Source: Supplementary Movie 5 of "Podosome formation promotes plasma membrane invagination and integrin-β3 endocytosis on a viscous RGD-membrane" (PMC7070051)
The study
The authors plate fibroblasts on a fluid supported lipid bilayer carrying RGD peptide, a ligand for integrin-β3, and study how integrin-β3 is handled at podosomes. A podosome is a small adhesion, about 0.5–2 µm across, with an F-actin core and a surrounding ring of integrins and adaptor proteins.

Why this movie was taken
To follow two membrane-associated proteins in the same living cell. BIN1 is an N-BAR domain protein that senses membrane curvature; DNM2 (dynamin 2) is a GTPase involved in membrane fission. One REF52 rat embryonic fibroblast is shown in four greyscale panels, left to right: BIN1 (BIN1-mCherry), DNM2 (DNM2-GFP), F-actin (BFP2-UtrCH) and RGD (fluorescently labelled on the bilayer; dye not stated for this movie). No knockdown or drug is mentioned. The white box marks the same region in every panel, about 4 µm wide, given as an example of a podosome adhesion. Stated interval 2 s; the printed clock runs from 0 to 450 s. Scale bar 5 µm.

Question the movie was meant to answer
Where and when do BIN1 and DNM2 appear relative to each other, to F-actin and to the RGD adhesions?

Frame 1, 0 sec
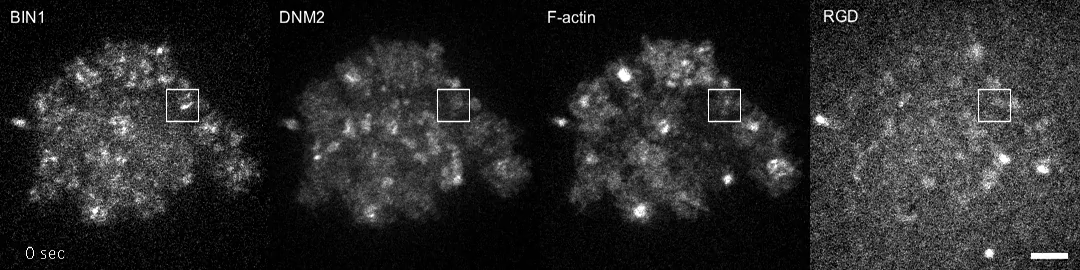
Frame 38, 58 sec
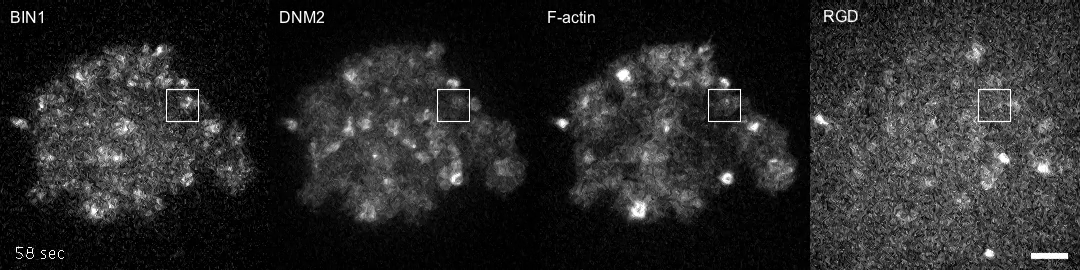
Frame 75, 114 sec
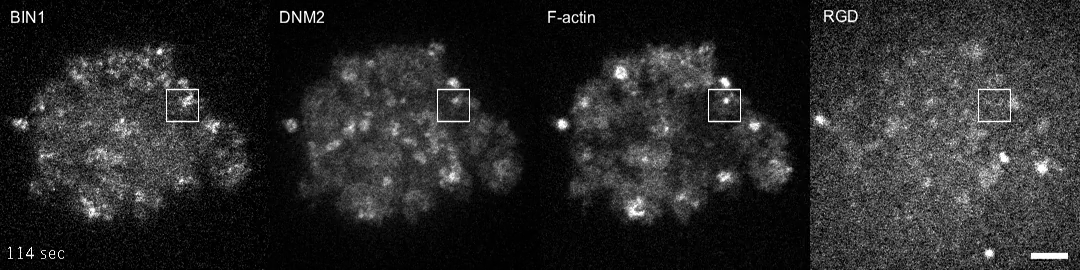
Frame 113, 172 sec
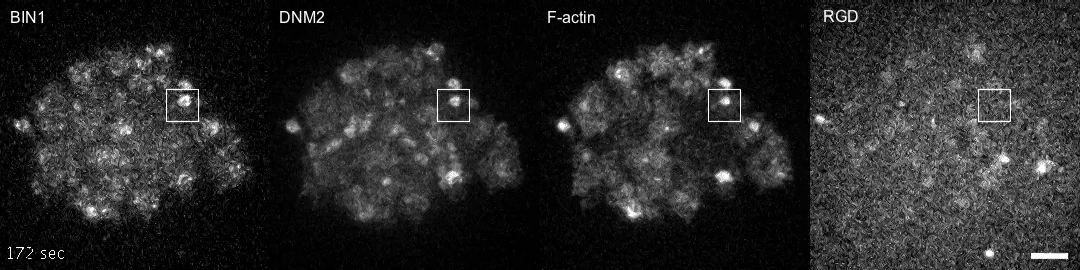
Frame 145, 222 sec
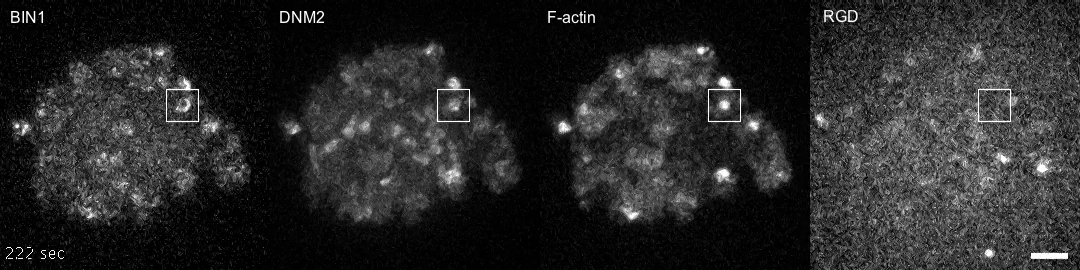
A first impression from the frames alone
Two new cores form on existing RGD clusters with actin first, BIN1 and DNM2 close behind, and local loss of ligand. The boxed actin dot brightens from about frame 51 and is compact by frame 67, while BIN1 and DNM2 become strong over the following frames. The notes put half-rise at 90, 103 and 108 s. The upper-edge core repeats the order at 395, 398 and 404 s. At both sites the RGD cluster fades as the core grows, although the RGD signal is noisy and needs averaging. Arrival of a curvature sensor and a fission GTPase during ligand loss is what coupled internalisation of integrin with its ligand would look like. Lateral sweeping or indentation of the bilayer would also fit.

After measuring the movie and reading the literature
Podosome birth: actin, BIN1, dynamin rise; ligand fades
In three new actin-cored adhesions of one cell, BIN1 and dynamin gather while the bound ligand fades, as the source paper already reports, but the order actin, then BIN1, then dynamin holds at only one of the three.

Podosomes are small adhesions in which an actin column pushes on the substrate inside an integrin ring. The first reader proposed that actin comes first, BIN1 and dynamin 2 follow, and bound ligand is lost, perhaps by uptake.

What goes against this comes first. The full order holds at one of three clean new cores. The ligand also fades at many clusters with weak or no actin growth, 17 of 24 and 2 of 5, although moving clusters and selection of bright spots inflate those counts. Whether BIN1, dynamin or uptake causes the loss cannot be tested in a one-plane, unperturbed movie.

What is seen is sound. After removing 68 repeated frames, three sites in this cell gain a compact actin core on a ligand cluster, BIN1 and dynamin 2 rise, and ligand falls, 3 of 3. At the box, ligand under the core falls well below its surroundings. A reference bead does not move.

The order depends on how it is measured. Following the box core gives actin, BIN1, dynamin at 96, 104 and 108 s, the first reader's order. A fixed disc gives BIN1 91, actin 105, dynamin 119 s. At the upper site dynamin and BIN1 are tied, and at the third site actin is last. Over 28 automatic sites with a BIN1 rise, BIN1 precedes actin at 13, follows at 12 and ties at 3. In Movies 3 and 4 dynamin or BIN1 half-rises before actin. Display clipping makes actin look early, and BIN1 is on the box ring from time zero.

On mechanism, a spot darker than its surroundings on a fluid layer suggests exclusion (inference), which the authors state and support with an intact lipid label and others measured with RGD-DNA. Uptake is supported by the paper's z-planes and perturbations, not by this movie. My Movie 2 measurement is ambiguous: in the small disc much of the rise at 1 um comes as the plane signal recovers.

The event is the paper's own: Fig 6a,b is this box, Fig 6c and Fig 4e average many podosomes, and Fig 7 draws the sequence. BIN1 is reported at 101 of 101 podosomes. What is left over is a set of single-cell lags that disagree. The finding is real in outline, unproven in order and mechanism, and already published.

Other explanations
1. Exclusion or sweeping alone, no uptake in this movie (about 25%): for, below-surroundings hole and recovery; against, RGD excess lost over 1.5 um at the upper site (1 of 1 measurable) and the paper's z-planes.
2. Uptake alone (about 5%): against, hole darker than its surroundings.
3. A fixed actin, BIN1, DNM2 order (about 10%): for, the tracked box; against, 2 of 3 clean cores, 40-site survey centred on zero lag, Movies 3 and 4.
4. RGD fades for a reason unrelated to the core, such as general cluster turnover or movement (about 15%): for, 17 of 24 weak-actin and 2 of 5 quiet clusters also fade; against, the dark spot coincides with and follows the core at the box.
5. Drift, repeats, bleaching or actin bleed-through (about 3%): bead stable, repeats removed, BIN1 and DNM2 form rings and fall from about 210 s while actin stays high to about 320 s.

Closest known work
Nearest: PMC7070051 (opened): same movie, box and model. Left as new: only per-site half-rise lags, which do not agree between sites. PMC6800454 (passages opened): RGD-DNA excluded under podosome cores on fluid bilayers, scaling with actin, bilayer intact; no BIN1 or DNM2. PMC4846324 (passages opened): Dab2, clathrin and dynamin2 at RGD-integrin-b3 clusters on bilayers; no core-aligned BIN1 timing. PMC3323523 (passages opened): actin, BIN1 and dynamin recruited in a similar window before scission at clathrin pits. PMC3857171 (passages opened): dynamin in invadosome architecture. PMC3527510 (abstract only): BIN2 at leucocyte podosomes. PMC3898747: not open.

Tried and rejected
Stable actin lead: rejected (1 of 3 cores follow the full order). Ten-event tracked survey: 7 of 10 dropped because tracking starts on an already bright core or actin does not clearly rise, so their half-times mean little; the choice of the three was made after seeing actin start and end levels. Forty-site survey with fixed discs: includes edge motion and expanding cores, used only as a check. RGD mass balance at the box: contaminated by neighbours beyond 8 px. Box recovery value at 450 s: the track moves from y 101 to 110. Movie 6: false colour, not used.

